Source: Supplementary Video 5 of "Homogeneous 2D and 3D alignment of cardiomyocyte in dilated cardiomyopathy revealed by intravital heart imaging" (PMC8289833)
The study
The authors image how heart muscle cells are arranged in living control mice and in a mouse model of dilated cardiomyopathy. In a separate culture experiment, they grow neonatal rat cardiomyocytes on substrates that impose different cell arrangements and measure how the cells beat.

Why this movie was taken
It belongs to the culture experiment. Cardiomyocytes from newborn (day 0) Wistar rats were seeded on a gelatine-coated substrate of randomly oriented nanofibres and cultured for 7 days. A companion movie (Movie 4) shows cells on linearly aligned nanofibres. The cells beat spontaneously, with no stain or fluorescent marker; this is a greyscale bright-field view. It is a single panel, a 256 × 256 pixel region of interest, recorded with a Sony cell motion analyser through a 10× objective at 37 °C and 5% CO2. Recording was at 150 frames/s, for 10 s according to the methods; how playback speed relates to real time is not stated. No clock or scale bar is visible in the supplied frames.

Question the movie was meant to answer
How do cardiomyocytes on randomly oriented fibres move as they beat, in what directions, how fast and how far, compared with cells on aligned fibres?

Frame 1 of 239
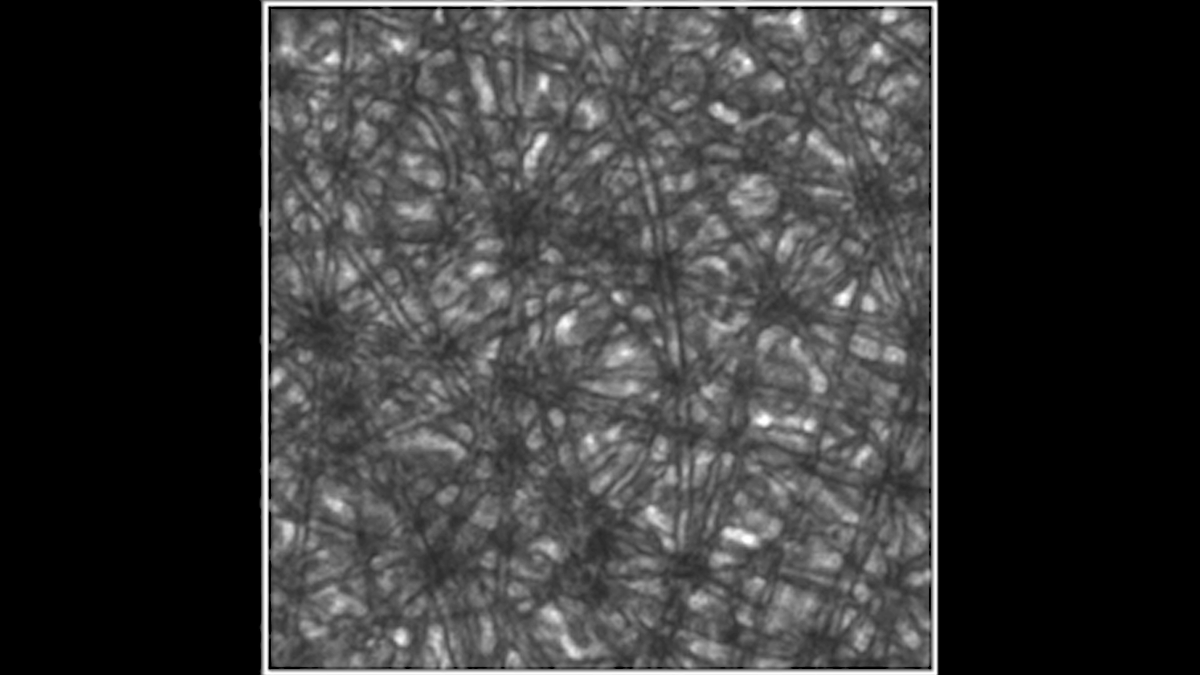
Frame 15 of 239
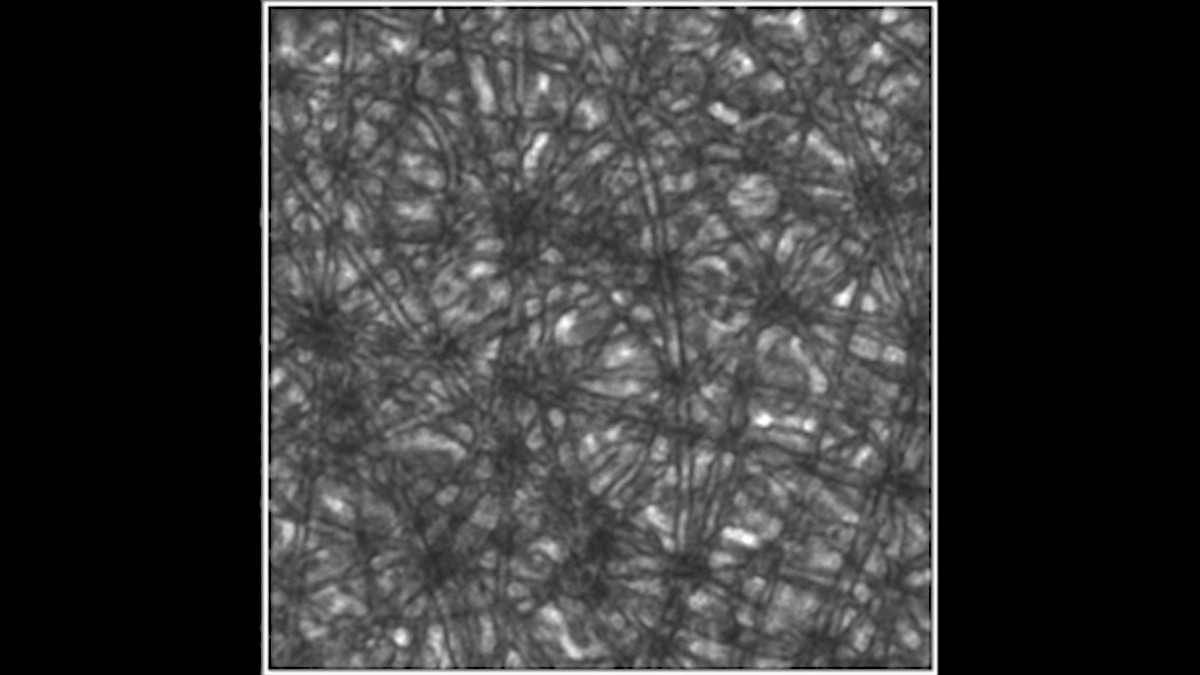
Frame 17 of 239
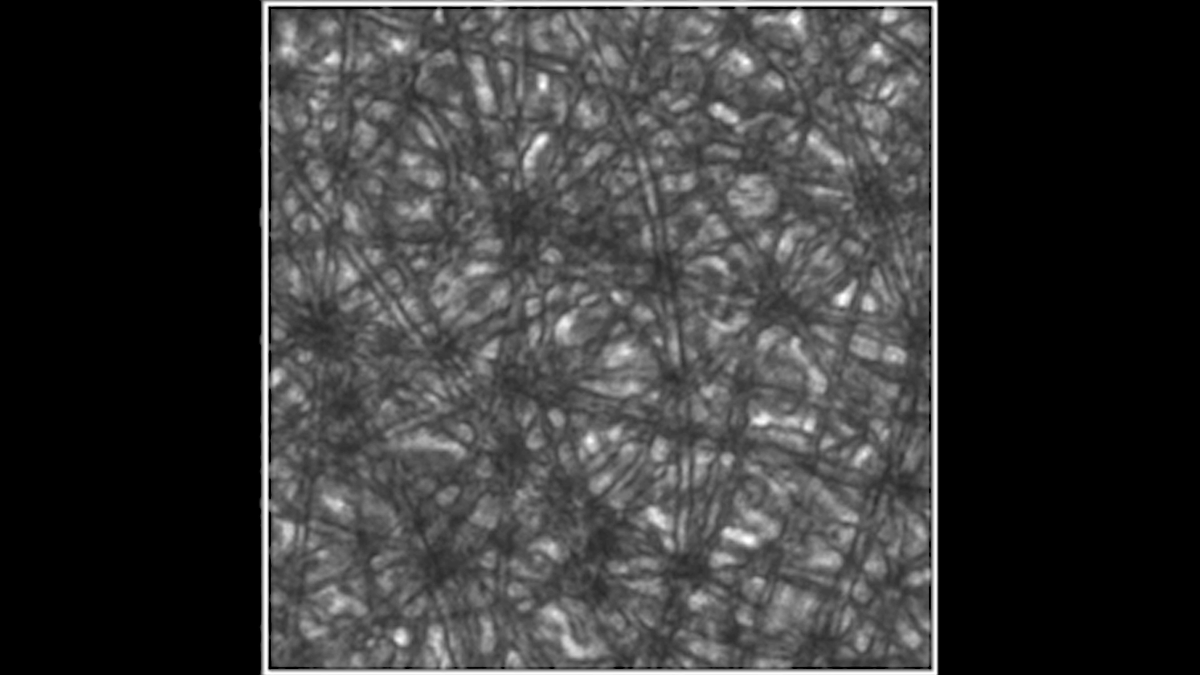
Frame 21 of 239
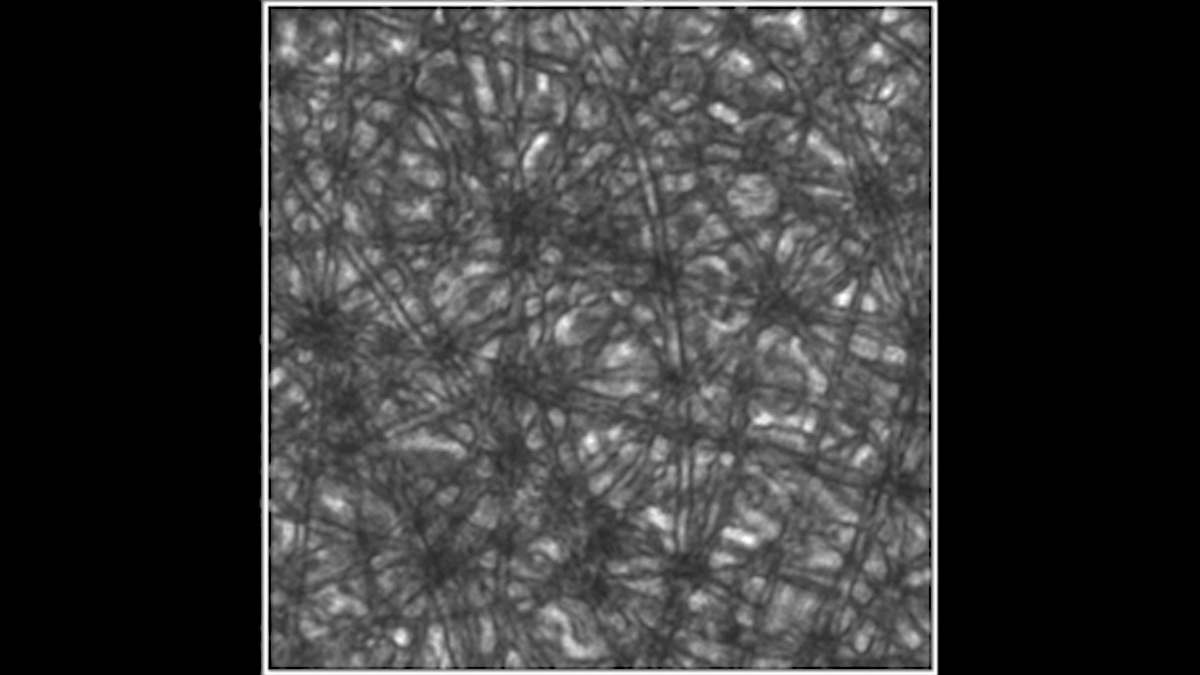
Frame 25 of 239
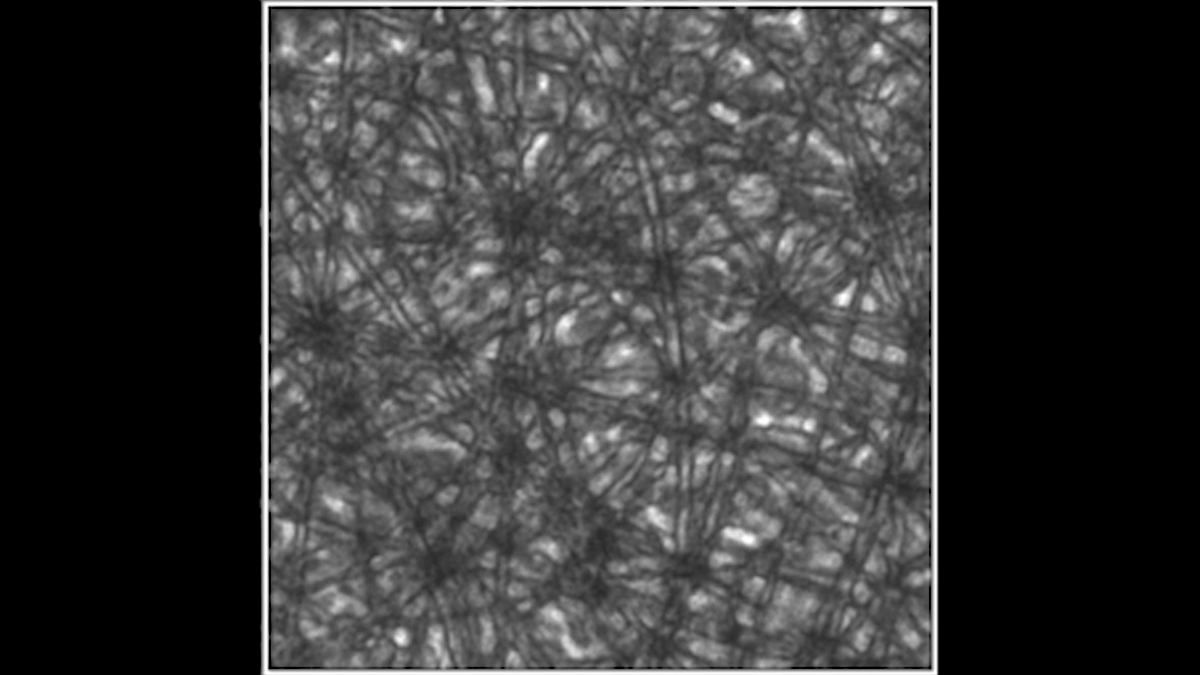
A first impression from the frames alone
Strands converge on several star-shaped nodes, which a purely random fibre mat would not obviously produce. Seen: many strands and elongated bright bodies radiate from several dark foci spread over the field, and the followed nodes move about a tenth as far as the most mobile bodies, or less. Established: straight fibres laid at random cross mostly in pairs, whereas contractile cells can gather matrix and form star-like arrangements. Inference: over seven days the cells may have pulled material into shared anchoring centres, or several elongated cells may meet there, turning a directionless mat into a set of local radial units. Beating would then look random across the field while being ordered around each node. Fibre clumps from manufacture or cell clusters from seeding could look the same.

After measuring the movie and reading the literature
Star-shaped fibre nodes: origin unsettled, no net pull
In one field of beating rat heart cells on random fibres, strands do converge on most of the dark star-like spots examined (8 of 11), but a single late image cannot tell whether chance, manufacture or the cells made them, and the beating shows no net pull toward them.

The deciding test, an image of the fibre mat before the cells were added, does not exist in the material, so the origin of the stars cannot be settled. A second test, whether random fibres alone make such stars, came out mixed.

The movie shows newborn rat heart cells beating on randomly oriented fibres. Dark star-shaped foci are visible. Of eleven picked by eye, eight have more strands pointing at them, from many sides, than 95% of random points. They are unchanged through the recording. The same field is printed in Fig. 4b and in the supplement. This is one field only.

Would random fibres do this? I drew mats of straight lines at 30 settings of line number, width and added texture and ranked them by likeness to the movie. In four of the five closest settings, none of ten mats reached the movie's strongest convergence peaks; in the fifth, four of ten did. On a joint score for spots both dark and convergent, one to three of ten mats reached the movie in all five. The movie also has more fine-to-middle scale contrast than nearly all mats, which may be cell bodies. So there is a modest excess over most matched mats, but chance is not excluded. Manufacture clumping would give the same excess.

The motion claim is partly right. The beat displacement repeats almost exactly. Four of eleven nodes move a tenth or less of the most mobile patches, but two move about three times the typical amount. Dark places without stars are equally quiet, and the set is not clearly quieter than random places (P=0.10). Quietness is not special to stars.

If nodes were active anchoring centres, motion might point at them. There is no net inward or outward motion at the eleven nodes; a planted pull of 0.05 pixel was detected, one of 0.02 was not. The axis of motion does lean toward radial at the hand-picked nodes (P=0.003), and this survives at the smallest analysis window. It weakens to P=0.06-0.12 at larger windows when only moving pixels count, blind node sets mostly lose it, and resting frames show a similar lean. It stays unresolved.

The passages I read do not discuss nodes. The nearest paper opened shows endothelial cells gathering soft fibres, less so when fibres are stiff or welded. Gathering by heart cells would be new, but nothing here shows it.

I judge a substrate origin most likely, about 70%, split between chance and manufacture; cells meeting at foci about 15%; matrix gathered by cells about 10%.

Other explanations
1. Clumping or bundling in manufacture, about 25%. For: modest excess over most matched mats; bundles of about 10 fibres form in another electrospun substrate (PMC6189938). Against: no bare-mat image.
2. Cells gathered matrix over seven days, about 10%. For: the same modest excess; endothelial cells gather soft fibres (PMC6327038). Against: there, stiffer or welded fibres reduce it; no excess darkness variation at blob scale; no net radial pull at the 11 nodes. Faint gathering would be missed: weak 8-arm planted stars left the top-8 score unchanged at 2.10.
3. Elongated cells or clusters meeting at foci, about 15%. For: two of 11 nodes move strongly, and a third moves 0.40 px. Against: the other eight are at or below 0.19 px. Not testable without stain.
4. Beating aligned to the radial axis (separate from origin), about 10%. For: at the 11 nodes cos2 0.103 against 0.003, P=0.003, P=0.002 with shifted constellations at window 5, and P=0.002-0.01 with moving pixels at window 3; dark minima also P=0.004 at window 3, threshold 0.15. Against: rest noise gives -0.01 to 0.11 at the same nodes; moving-pixel tests at windows 5 and 8 give P=0.06-0.12; blind convergence peaks with moving pixels P=0.11-0.85. A planted-motion check found no measurement bias, so noise geometry is a suspicion and not a proof.

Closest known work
Nearest: PMC6327038 (passages opened). Endothelial cells pull electrospun dextran fibres together while forming networks. Same: cells on a fibre mat. Differs: soft suspended fibres, other cells, gathering measured over time. What would be left as new is gathering by beating heart cells on this mat, which is not shown here.
PMC6189938 (passages opened): cardiomyocytes on aligned and random PVDF fibre bundles; no node analysis in those passages.
PMC10693444 (passages opened): neonatal rat ventricular myocytes on random to aligned scaffolds; overall alignment measured; no star nodes in those passages.
PMC7511828 (passages opened): SI8000 motion vectors in stem-cell-derived heart-cell sheets; no fibres in those passages.
PMC5698442 (passages opened): honeycomb electrospun scaffolds made on purpose.
Nine searches gave no paper on star nodes with radial beating, from titles and openings.

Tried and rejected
A structure-tensor star score fixed on bright bodies and missed the dark nodes; dropped. Phase-scrambled images destroy lines, so they are a poor null. The first planted-star control raised no summary score; the power check finds strong 16-arm stars (2.43 against 1.24) and weak 8-arm stars poorly (1.50 against 1.15). My earlier conclusion that random mats make equally strong stars was too firm; after matching the mats to the movie it holds for some settings only, and was withdrawn.

